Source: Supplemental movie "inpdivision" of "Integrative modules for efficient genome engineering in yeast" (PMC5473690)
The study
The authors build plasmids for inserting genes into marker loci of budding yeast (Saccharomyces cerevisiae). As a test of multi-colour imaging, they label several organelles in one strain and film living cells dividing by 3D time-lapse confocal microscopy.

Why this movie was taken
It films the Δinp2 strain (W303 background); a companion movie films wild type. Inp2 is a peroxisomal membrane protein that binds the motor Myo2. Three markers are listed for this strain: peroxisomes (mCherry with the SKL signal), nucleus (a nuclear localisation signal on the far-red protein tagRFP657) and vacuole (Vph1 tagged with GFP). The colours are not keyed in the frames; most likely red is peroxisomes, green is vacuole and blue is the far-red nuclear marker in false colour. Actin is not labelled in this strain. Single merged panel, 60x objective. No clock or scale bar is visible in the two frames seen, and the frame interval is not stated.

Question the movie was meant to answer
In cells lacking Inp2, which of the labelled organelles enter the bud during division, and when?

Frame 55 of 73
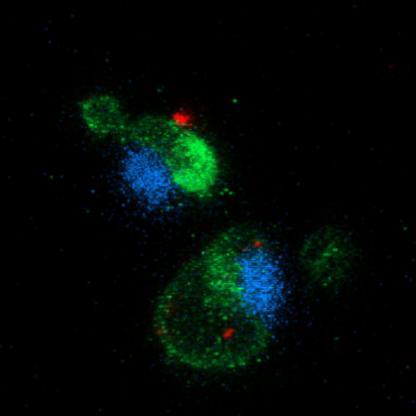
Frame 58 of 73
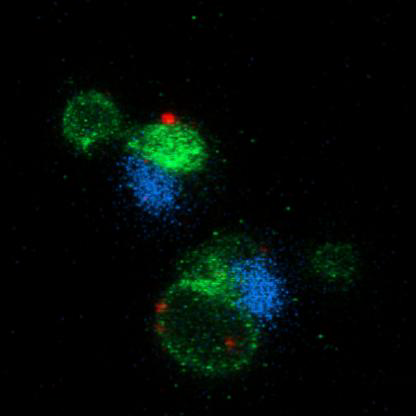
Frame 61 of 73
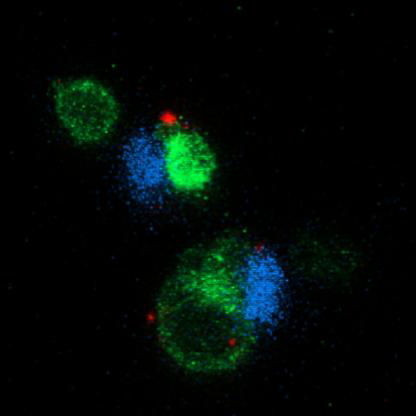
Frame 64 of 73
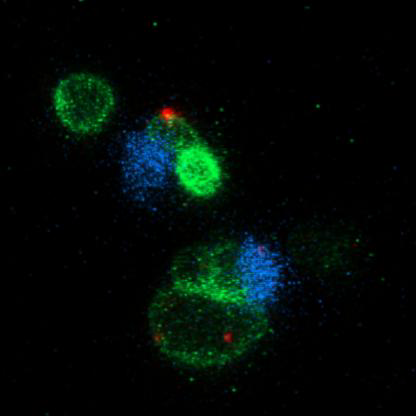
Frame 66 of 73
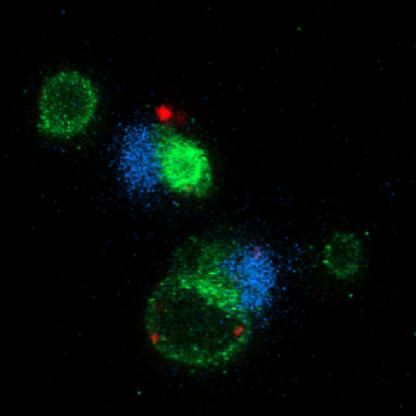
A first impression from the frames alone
Mother keeps a Vph1-rich vacuole while the bud receives Vph1-poor membrane. Seen: until about frame 52 Vph1 is spread fairly broadly over the mother's vacuole. By frames 55-56 it is concentrated in one compact, very strong sphere away from the bud, while the lobe leading to the bud and the bud's own vacuole are dim. The difference lasts to the end, when bright and dim compartments still lie side by side in the mother. Known: a membrane protein free to diffuse in one continuous membrane should even out, so a lasting step implies separate vacuoles or a diffusion barrier. Inference: the cell divides its vacuole into V-ATPase-rich and V-ATPase-poor parts as inheritance starts, and only the poor part is drawn into the bud. New Vph1 could also be delivered mainly to one of two unfused vacuoles. Compaction of a crowded membrane explains some of the gain in brightness, but not why neighbouring membrane becomes dim.

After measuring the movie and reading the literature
One yeast mother keeps a brighter vacuole
In one of three filmed mother-bud pairs, a compact, brightly labelled part of the vacuole stays in the mother while the bud's vacuole remains about 2.5 times dimmer; the unevenness starts before the bud is filled, and its cause was not tested.

The test that would settle this, a second vacuole membrane marker or photobleaching between bright and dim parts, cannot be run on these files. What follows is about brightness in one cell.

The yeast vacuole is partly passed to the bud, and Vph1, a membrane subunit of its proton pump, marks it. The first reader saw a mother keep a bright vacuole while its bud got dim membrane. In the upper mutant cell that contrast is real: the compact body's edge is 171-203 at frames 60-71 against 62-89 for a bud vacuole of comparable size. Gain, saturation, depth and colour leakage do not readily explain it.

It is strong in 1 of 3 mother-bud pairs. By one shared statistic the mother/bud ratio is 2.66 there and 1.84 in the lower mutant cell, whose bud is partly out of focus. In wild type it starts at 2.8, when the bud vacuole is new, and falls to about 1 by frame 40. Nothing ties the effect to Inp2.

The timing needs correcting. The compact sphere appears at frames 55-56, but the mother's vacuole is already uneven by frame 35 and its bright-to-dim ratio reaches 3.1 by frame 49, with almost nothing in the bud. Inheritance therefore did not start the unevenness. Neither is the bud plainly depleted: its rim (72-81) matches the mother's outer edge before inheritance (68-91).

Two measurements cut against that reading. The bud's mean (48-58) is below the mother's projected mean just before inheritance (71-77), so some depletion is possible. And the bright-to-dim ratio within the mother is as high in the other two mothers (2.7 and 3.1), so it may partly reflect lobes overlapping in projection.

The bright body is fuller in the middle than a simulated single shell, whereas the bud mostly fits one. Folded, nested or stacked membrane is therefore my preferred account, at about even odds. Total Vph1 signal rises about 4.7-fold, so delivery of new Vph1 to one unfused vacuole may contribute. Sorting of pump-rich from pump-poor membrane is not excluded but is not needed.

The paper prints this cell in Figure 2C, where the pattern can be seen, without comment; the supplement does not show this experiment. The nearest paper opened found no mother-bud asymmetry of Vph1-GFP in first divisions. What is left as new is a single exception, and an ordinary membrane-folding cause remains likely.

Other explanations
1. True sorting of V-ATPase-rich from V-ATPase-poor membrane, about 12%. For: mother total stays level while bud fills from the dimmer lobe; bud below the mother's mean; second mutant pair leans the same way (1.84). Against: unevenness precedes inheritance; wild-type bud reaches mother level by frame 40; Vph1-GFP published as not asymmetric in first divisions.

2. New Vph1 delivered mainly to one of two unfused vacuoles, about 15% as sole cause. For: total rises about 4.7-fold, mostly as bright signal. Against: does not explain the filled interior. May coexist with the best explanation.

3. Projection overlap, geometry or focus, about 15%. For: bright patches and high p90/p10 occur in all three mothers; lobes tumble and overlap. Against: the bright sphere persists about 18 frames through rotation; simulated rim changes with size only modestly; nuclear signal similar in mother and bud.

4. Lumenal GFP or autofluorescence such as ade2 pigment, about 5%. For: filled centre. Against: granular rim; red in the bright body 6-8, like the lower cell's vacuole at 6.5-8 (bud 4.6-5.2).

5. Phase separation in one continuous membrane, about 3%. Not excluded; published domains are in ageing or early stationary cultures (abstracts only).

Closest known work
Nearest: PMC4175738 (opened at matching passages; its figure not viewed). Vph1-GFP and Vma2-GFP in cells in their first division: no mother-bud asymmetry found. Same protein and question, opposite outcome. Left as new: one mother in which one compact part stays about 2.5-fold brighter than the bud; an exception of n = 1, not a rule.
PMC12074022 (opened at passages): vacuolar Vph1-GFP equal in old and young cells; population data.
PMC4586482 (opened at passages): Vph1-GFP and FM4-64 always colocalise in wild-type mother and daughter; uninherited buds make new Vph1-positive vacuoles. Here a strand into the bud is visible.
PMC10590757 (opened at passages): vacuolar pH cycles with division; passages seen contain no Vph1 partitioning.
PMC7690685, PMC10776997 (abstracts only): V-ATPase-poor domains / phase separation in other growth states.
PMC5805771 (abstract only): ruffled, invaginated vacuoles under heat stress; resembles the folding explanation.

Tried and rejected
Display gain change: lower cell stable. Saturation: few pixels. Blue leakage: subtracted, result unchanged for three factors. Red pigment: no strong red excess. Size effect on rim brightness: too small. Single abrupt redistribution at frames 55-56: not supported, contrast rises from about frame 33. Use of mother p90/p10 as proof of two compartments: withdrawn, as high in the other two mothers. Automatic bud segmentation failed at frames 53-59 and 72-73; a check used hand-set neck positions, and its bud sums at frames 69-73 are not used. Ten searches of titles and abstracts found no report of two Vph1-unequal vacuoles in one dividing mother.

